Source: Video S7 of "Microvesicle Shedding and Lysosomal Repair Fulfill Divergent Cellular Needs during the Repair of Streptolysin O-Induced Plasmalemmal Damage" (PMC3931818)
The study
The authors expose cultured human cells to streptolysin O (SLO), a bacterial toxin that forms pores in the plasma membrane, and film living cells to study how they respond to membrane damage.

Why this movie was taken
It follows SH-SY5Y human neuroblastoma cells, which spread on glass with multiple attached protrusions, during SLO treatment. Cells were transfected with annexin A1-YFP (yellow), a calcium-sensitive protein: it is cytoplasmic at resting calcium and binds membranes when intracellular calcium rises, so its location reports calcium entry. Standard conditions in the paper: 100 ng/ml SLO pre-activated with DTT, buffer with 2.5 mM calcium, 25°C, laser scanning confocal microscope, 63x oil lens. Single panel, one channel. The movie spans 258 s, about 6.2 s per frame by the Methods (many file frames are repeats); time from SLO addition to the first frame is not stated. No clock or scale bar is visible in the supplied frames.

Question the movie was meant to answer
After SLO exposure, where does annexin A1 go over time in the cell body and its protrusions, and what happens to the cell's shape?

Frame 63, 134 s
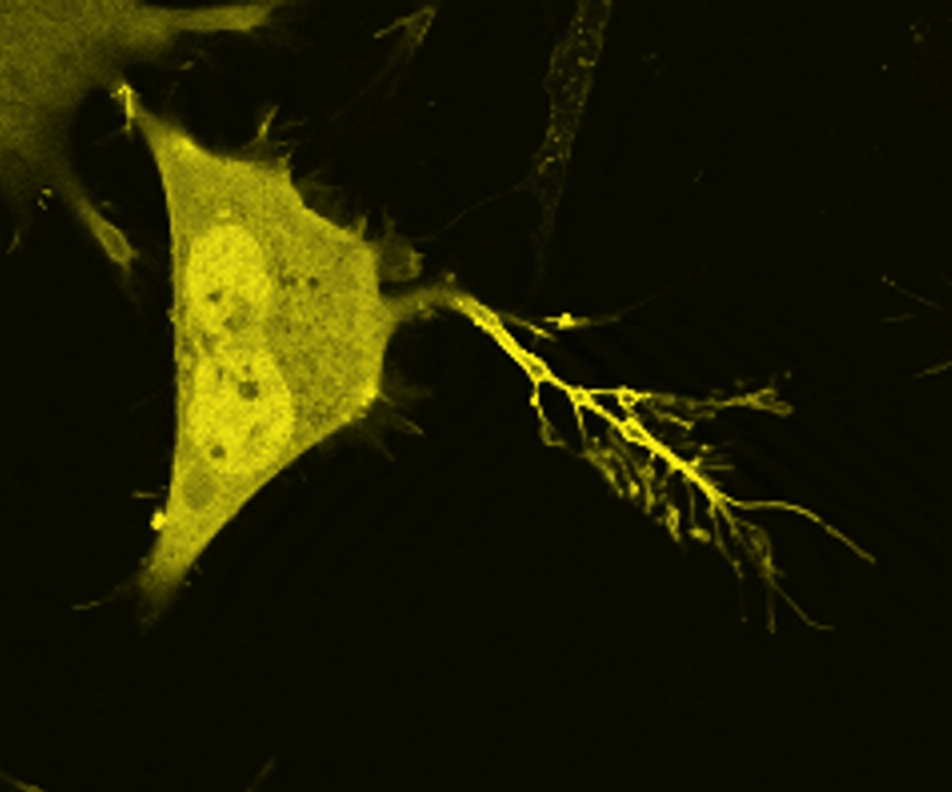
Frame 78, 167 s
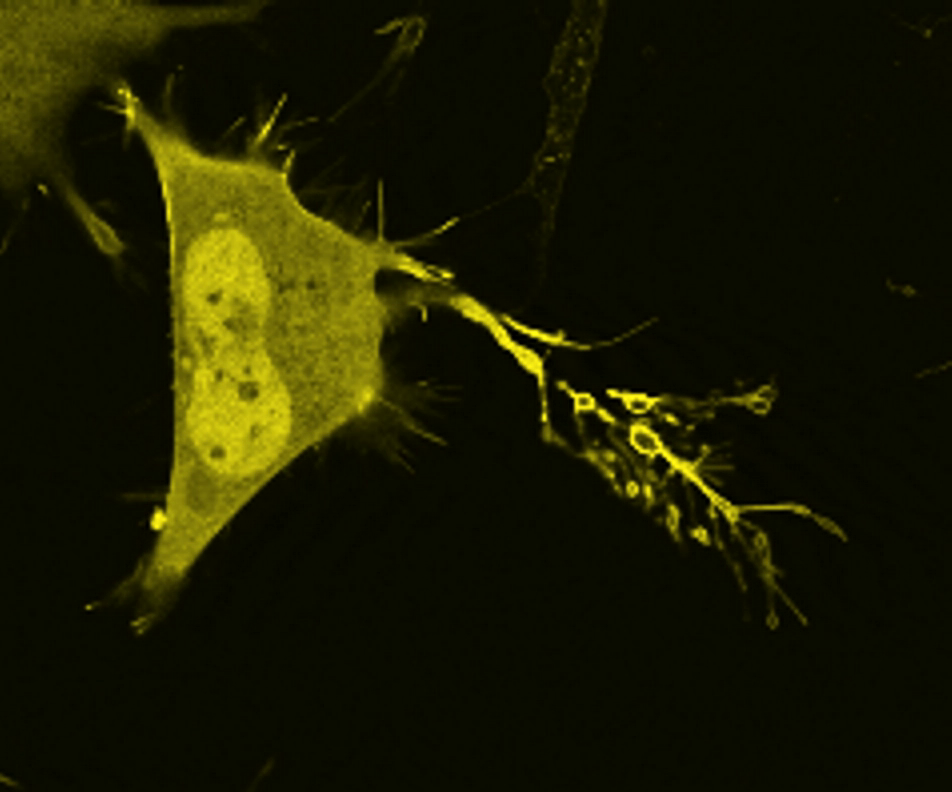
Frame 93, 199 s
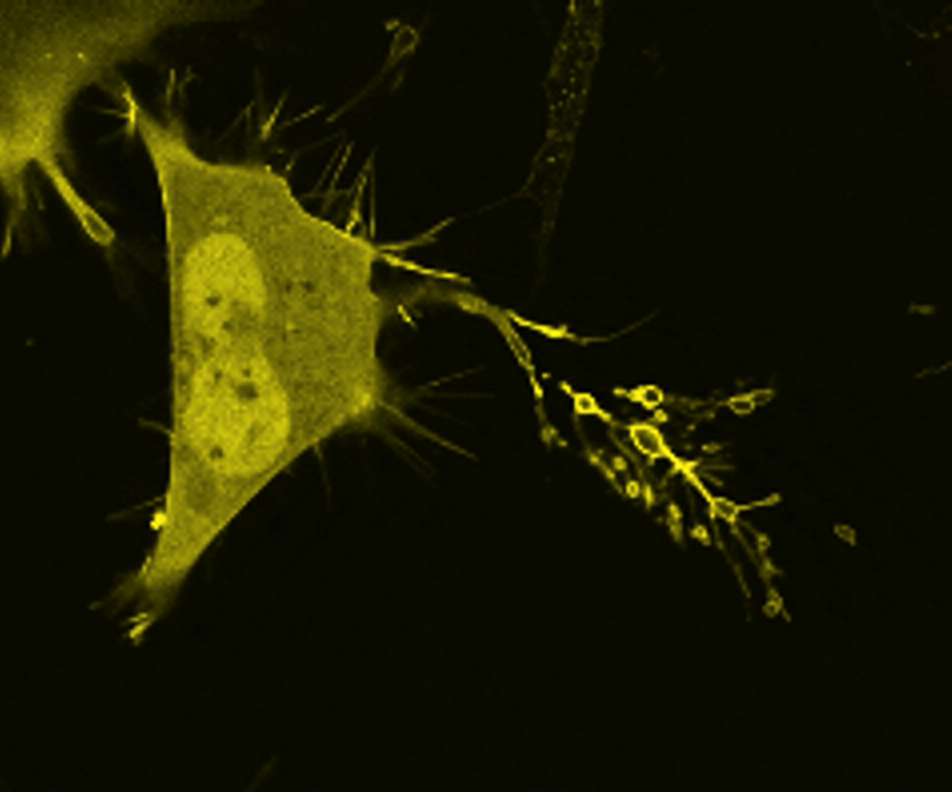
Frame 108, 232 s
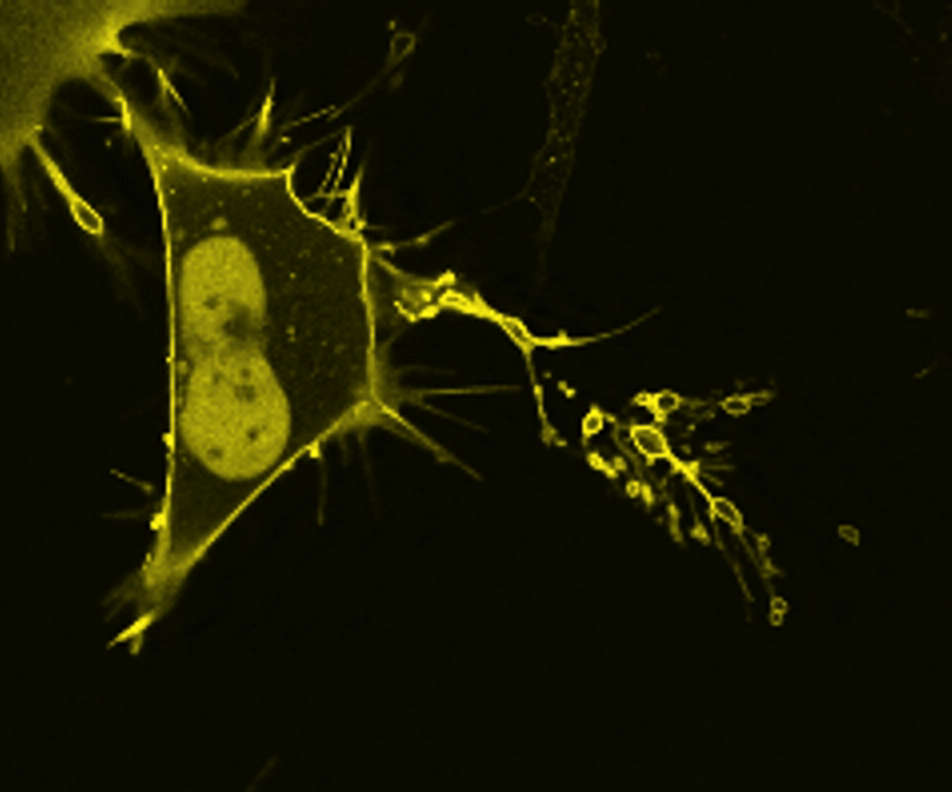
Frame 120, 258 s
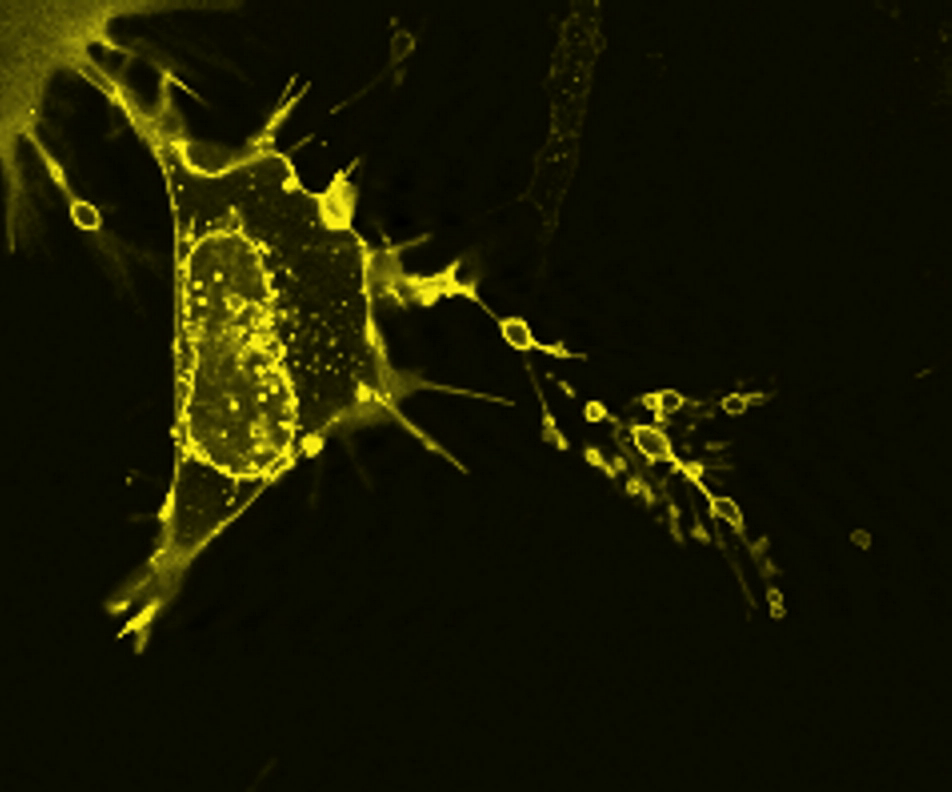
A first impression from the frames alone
Nuclear exclusion zones fade before annexin A1 coats the envelope, and an intranuclear focus lights up first. Seen: the nuclear interior keeps sharp dark spots, probably nucleoli, through about 232 s. They are faint at 243 s and nearly gone at 249 s. The envelope is outlined only at 245-249 s and thickly coated by 254-258 s. A small bright focus already lies inside the lower lobe at 243 s, where the envelope is not yet coated, and it is larger at 249 s. Known: annexin A1 binds acidic lipid when calcium is high and is reported to bind nucleic acids; nuclei can contain envelope invaginations. Inference: the nuclear interior may change first, through loss of nucleolar exclusion or nucleolar reorganisation, with calcium or annexin reaching an envelope invagination before the outer envelope. The notes describe the envelope coating and falling interior but not this earlier step. A focus change could hide the spots, although the nuclear outline stays sharp.

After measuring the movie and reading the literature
Nucleoli usually fade before annexin coats dying nuclei
In 6 of 7 measured nuclei of human cells lysing after a pore-forming toxin, dark spots that keep a fluorescent annexin out (probably nucleoli) faded about 6 to 37 seconds before the annexin coated the nuclear envelope; in the seventh both happened in the same scan.

Two tests this claim needs could not be run: z-stacks, to show that nucleoli did not simply leave the optical section, and a nucleolar marker, to show that the dark spots are nucleoli.

In the filmed neuroblastoma cell, annexin A1-YFP fills the nucleus apart from a few sharp dark spots. Relative to nucleoplasm they are steady to 225 s (0.43-0.47), then about 0.5 at 232 s, 0.67-0.81 at 238 s and 0.82-0.89 at 245 s, where spot-free nucleoplasm reads about 0.9. They brighten in absolute terms while the nucleoplasm dims. The envelope has no peak at 238 s and a clear one at 245 s. Remnants stuck to the glass stay sharp throughout. The first reader's order is right, with fading starting slightly earlier than stated.

Video S10 gives an independent look in HEK 293 cells. With thresholds, fading precedes the rim in 5 of 6 measurable nuclei, by 1, 1, 2, 3 and 6 scans of 6.2 s; in the sixth both cross in the same scan. With the first cell that is 6 of 7. Nuclei in one field fade at different times, which excludes stage drift, and three surviving cells keep nucleoli to the end by eye.

Several results weaken the claim. One surviving S10 cell also lost its dark spot with no rim. Absolute brightening before the rim was negligible in three of six HEK nuclei. Three nuclei grew in area before the rim, so swelling could contribute, although one shrank and another faded before most of its growth. The two top-left nuclei may not be independent. Other movies were not testable or had no scored lysing nucleus.

The focus is best read as a cytosol-filled fold or inlet of the envelope: its dark core darkened in the scan when the cytosol lost annexin, while the other spots did not, and it was then ringed. It was coated one scan before the outer rim in this cell only; in an S10 nucleus ring and rim appeared together.

My reading is that the nucleolar barrier usually fails shortly before annexin binds the envelope. The order is seen; calcium or ions as cause, and dissolution or entry as mechanism, are untested.

The paper shows this cell as lysed (Fig. 6A) and describes no nucleolar step in the text or in Figs 1, 3, 4, 6, 7 and 8. Ten searches of open titles and abstracts found no report, which is a limited search.

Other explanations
1. Stage focus drift: about 3%. Against: sharpness, out-of-step neighbours.
2. The nucleus swells, rises or flattens so nucleoli leave or blur within the slice: about 20%. For: no z-stack; spots are about section size; mask area grew before the rim in the middle (768 to 1020, f104-f118), lower-left (711 to 837, f111-f118) and one top-left nucleus (494 to 573, f53-f56). Against: upper-right area fell (1402 to 1365, f87-f92) while its nucleoli faded; in the middle nucleus the fade at f106 came before most of the growth (807 then, baseline 725-811); main nucleus about +2% f105-f108. Areas are threshold-based and noisy.
3. Contrast loss from dimming nucleoplasm: about 3%; excluded in the main movie by absolute gain, not excluded on that ground in the three HEK nuclei with negligible gain, though pure dimming should leave the ratio unchanged.
4. Annexin binding nucleolar RNA: about 7%. Against: no clear overshoot before the rim.
5. Haze from annexin on the envelope above and below: about 10%. For: grazing patches at f117-120; rim ratio is creeping up in some HEK nuclei. Against: middle nucleus fades 6 scans early.
Focus: patch on nuclear roof or floor about 25%; other nuclear body about 5%.

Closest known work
Opened: PMC3931818 (source): same cells; envelope coating visible, nucleolar step not described. PMC12847973 (nuclear-term passages only): annexin translocation and nuclear dye uptake after pore-forming toxins, including SLO; nothing on nucleolar exclusion in those passages. New relative to both: the order, nucleolar exclusion lost before envelope coating.
Search openings only, not opened: PMC9266233 (annexin A1 in the nucleus, DNA damage); PMC9243388 (nuclear envelope invaginations); PMC1950097 (calcium crosses the envelope freely in neurons); PMC6679011 (physical properties of nucleoli); PMC5133708 (nucleophosmin leaving nucleoli under stress).
Calcium-driven annexin binding to the envelope is, from memory, long known; no open paper was found to verify it. Ten searches returned no report of this order.

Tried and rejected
Rejected: stage drift, repeated frames, saturation, pure dimming (main movie). My first draft said 6 of 6 HEK nuclei; thresholds give 5 of 6, and the draft's 'cell-autonomous' and 'reproducible event in two lines' are withdrawn (one SH-SY5Y cell only). Failures: a check rim ratio returned NaN, so printed profiles were used, and its areas from f111 include plasma membrane; in a check the spot tracker left the right-hand S10 nucleus; a check crashed after one nucleus because no onset was found with its baseline window, so baseline windows were set by hand; a check control ellipses missed the nucleoli, so survivors are judged by eye only. Right-hand nucleus ellipse gives a meaningless 0.06 at f56 (cell moved). A 'focus first' rule fails: in the S10 top-left nucleus the internal ring and rim appear in the same scan. Bright dots at f117-120 do not consistently match old dark spots.

